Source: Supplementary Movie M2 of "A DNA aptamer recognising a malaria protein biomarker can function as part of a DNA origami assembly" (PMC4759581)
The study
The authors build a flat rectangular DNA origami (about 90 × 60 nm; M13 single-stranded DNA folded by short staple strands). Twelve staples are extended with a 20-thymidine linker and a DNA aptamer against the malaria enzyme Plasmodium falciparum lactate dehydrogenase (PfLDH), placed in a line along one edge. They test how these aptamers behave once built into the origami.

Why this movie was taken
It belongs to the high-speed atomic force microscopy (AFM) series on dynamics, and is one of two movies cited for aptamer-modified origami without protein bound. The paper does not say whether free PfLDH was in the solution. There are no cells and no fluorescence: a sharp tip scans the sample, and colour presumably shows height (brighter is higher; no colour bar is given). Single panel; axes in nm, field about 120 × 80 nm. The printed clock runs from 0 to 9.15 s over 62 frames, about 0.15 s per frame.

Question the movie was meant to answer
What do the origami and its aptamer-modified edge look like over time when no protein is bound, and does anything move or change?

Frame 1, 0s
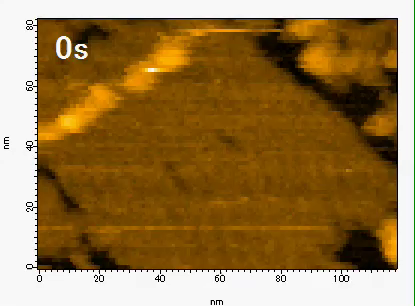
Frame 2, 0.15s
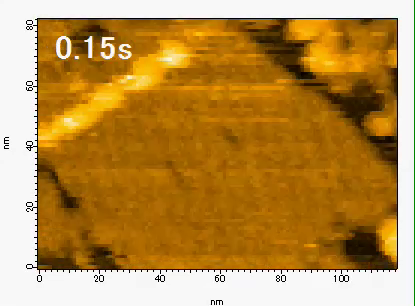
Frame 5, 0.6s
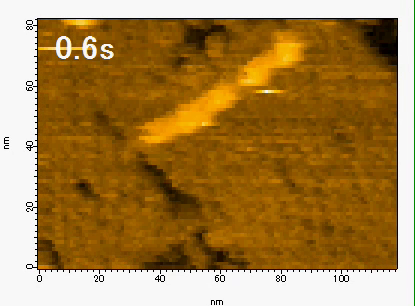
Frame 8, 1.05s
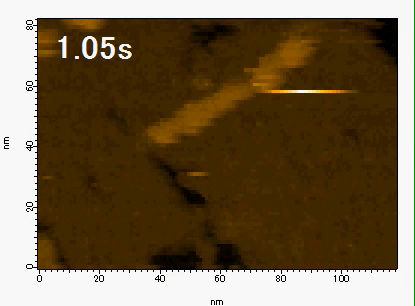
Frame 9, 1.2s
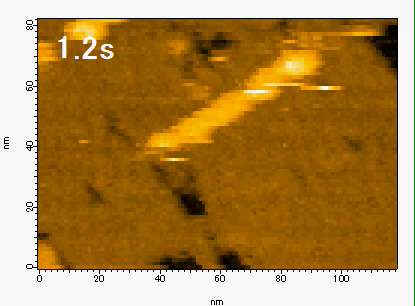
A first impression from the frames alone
The recurring break, a mid-sheet slit and the crack beyond the ridge lie roughly on one line along the probable helix direction. Seen: a straight line through the crack and the weak site reaches the nearer of the two sheet slits, within a few nanometres by eye. The weak site and slit are already aligned this way at 0 s, before the drift, so they move as one body. The line runs roughly perpendicular to the ridge, the direction helices should take if they end near that edge. Inference: one weakly connected helix pair, perhaps with missing staples or absent crossovers, may run through all three places. The break would then reflect a local opening of the sheet under the aptamers, not only tether motion or row spacing. The slit sits about 32 to 37 nm from the ridge. With the aptamer row 13 to 15 nm inside the end, that is near mid-length of a 90 nm tile, where rectangular origami often has its scaffold seam. Three points can align by chance, and the crack may belong to the joint with another tile.

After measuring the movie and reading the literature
Break, slit and crack: one rough line, unproven
On the single flat DNA tile filmed, a break in the aptamer row, a small slit and a crack lie roughly on one line, but the crack looks like the joint with the next tile and the slit does not open when the row breaks, so a common cause is not shown and coincidence is more likely.

The claim needs three tests: that slit and break open together, that they share a helix in many tiles, and that removing staples moves the break. The first came out against it. The other two cannot be run on these movies. What follows concerns one tile in one movie.

The first reader saw a recurring break in the aptamer row, a slit in the sheet and a crack beyond the row on one line, and proposed a weak helix pair through all three. I corrected drift and redrew each frame in the tile's own axes. The features are real. In 33 of 58 frames the ridge has a clear minimum, at s=5.0 nm (5-95% range 3.8-6.0), lasting from about frame 39. The nearer slit is at s=0.8-1.8, begins 23-28 nm from the row, and runs perpendicular to it, as do the tile's side edges. Break and slit are 3-4 nm apart, about one helix.

The crack weakens the story. In frames 21-62 its long axis is parallel to the row, and it starts about 15 nm beyond it, near the designed tile end. I infer a joint with the next tile. At 18 nm wide, it would match many break positions.

Slit and break did not open together: the slit grew shallower as the break deepened, and frame-to-frame changes were uncorrelated. Of two clear slits, only one aligns with a break.

Several measurements point the other way. The crack was oblique in frames 5-20, and one arm darkened around the time of the break. The strip between row and crack has a shallow dip near s=1. The nominal chance of three such features aligning is 6%, or 21% for slit and break alone, before allowing for choosing them after looking. No clear groove joins slit and break, but one of single-helix depth could be missed.

M3 is ambiguous. Of four tiles measured, two have mid-row gaps (0.51 and 0.52 of the row) with faint seam-level dips inside them; in one of these the deepest dip is elsewhere. A third has its dip outside the gap. The one strong slit is about 3 nm from a gap edge, 8 nm from its centre. Chance was not tested there.

The paper reports gapped rows and attributes them to missing or paired aptamers; it does not discuss slits or joints. The slits lie near the drawn seam.

Commitment: about 65% that this is a tile joint, a seam-level slit and an aptamer gap aligned by chance. Cause and mechanism are untested. Scoring slit and gap positions blind on many tiles, with and without aptamers, would decide.

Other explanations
1. Row gap and seam-level defect share a helix position, crack unrelated (about 18%). For: one-helix offset in M2; in M3, tile X's deepest seam-level column (z -5.7) and tile Y's second deepest (z -3.4) fall inside the mid-row gap, and tile W's strong slit (z -12) is about 3 nm from a gap edge. Against: Y's deepest column is elsewhere, Z's dip is 4-5 nm outside its gap, W's gap centre is about 8 nm from the slit, gaps cover much of each row so near misses are expected; M2's second slit has no gap.
2. One weak helix pair through all three places (about 12%). For: the dip in the strip beyond the ridge, crack arm opening around the time of the break. Against: crack parallel to the ridge at the expected tile end, no clear continuous groove, no co-opening of the slit.
3. Imaging artefact makes the features (about 5%). Against: slits, crack and break stay fixed in the tile frame through about 18 nm of drift and scan offsets. The tip may still cause the break itself; the authors blame it for damage in M4.

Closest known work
PMC4759581 (source; opened) is nearest: gapped, variable aptamer rows, with two explanations. Left over: only the position of one row gap relative to a seam-level slit and a tile joint, in one tile.
PMC5913233 (passages opened): staple incorporation in a 2D rectangle runs from 48% at edges to 95% in the centre; explains missing modified staples, does not treat slits or aligned defects.
PMC7496922 (passages opened): the HS-AFM tip can disrupt bound ligand on origami; supports a tip cause for row changes, different ligand.
Search results only, not opened: PMC4560778, PMC12058615, PMC9268156 (tile lattices under HS-AFM); PMC7986372 (origami damage and self-repair).

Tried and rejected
First groove test returned missing values for t=23-48; redone for t=8-40, where it detects both known slits, so it is sensitive to depths of about 0.1 but would miss a shallow one-helix weakness. The strip beyond the ridge was tested only in a check. FFT of the sheet texture gave mixed directions (51-128 deg), so helix direction rests on tile edges and slits. Frames 1-4 were left out (poor overlap or distortion), so alignment at 0 s is seen by eye in the kymograph only, not measured. M3 as a clean refutation was considered and dropped. Brightness is relative and normalised per frame; there is no height bar.

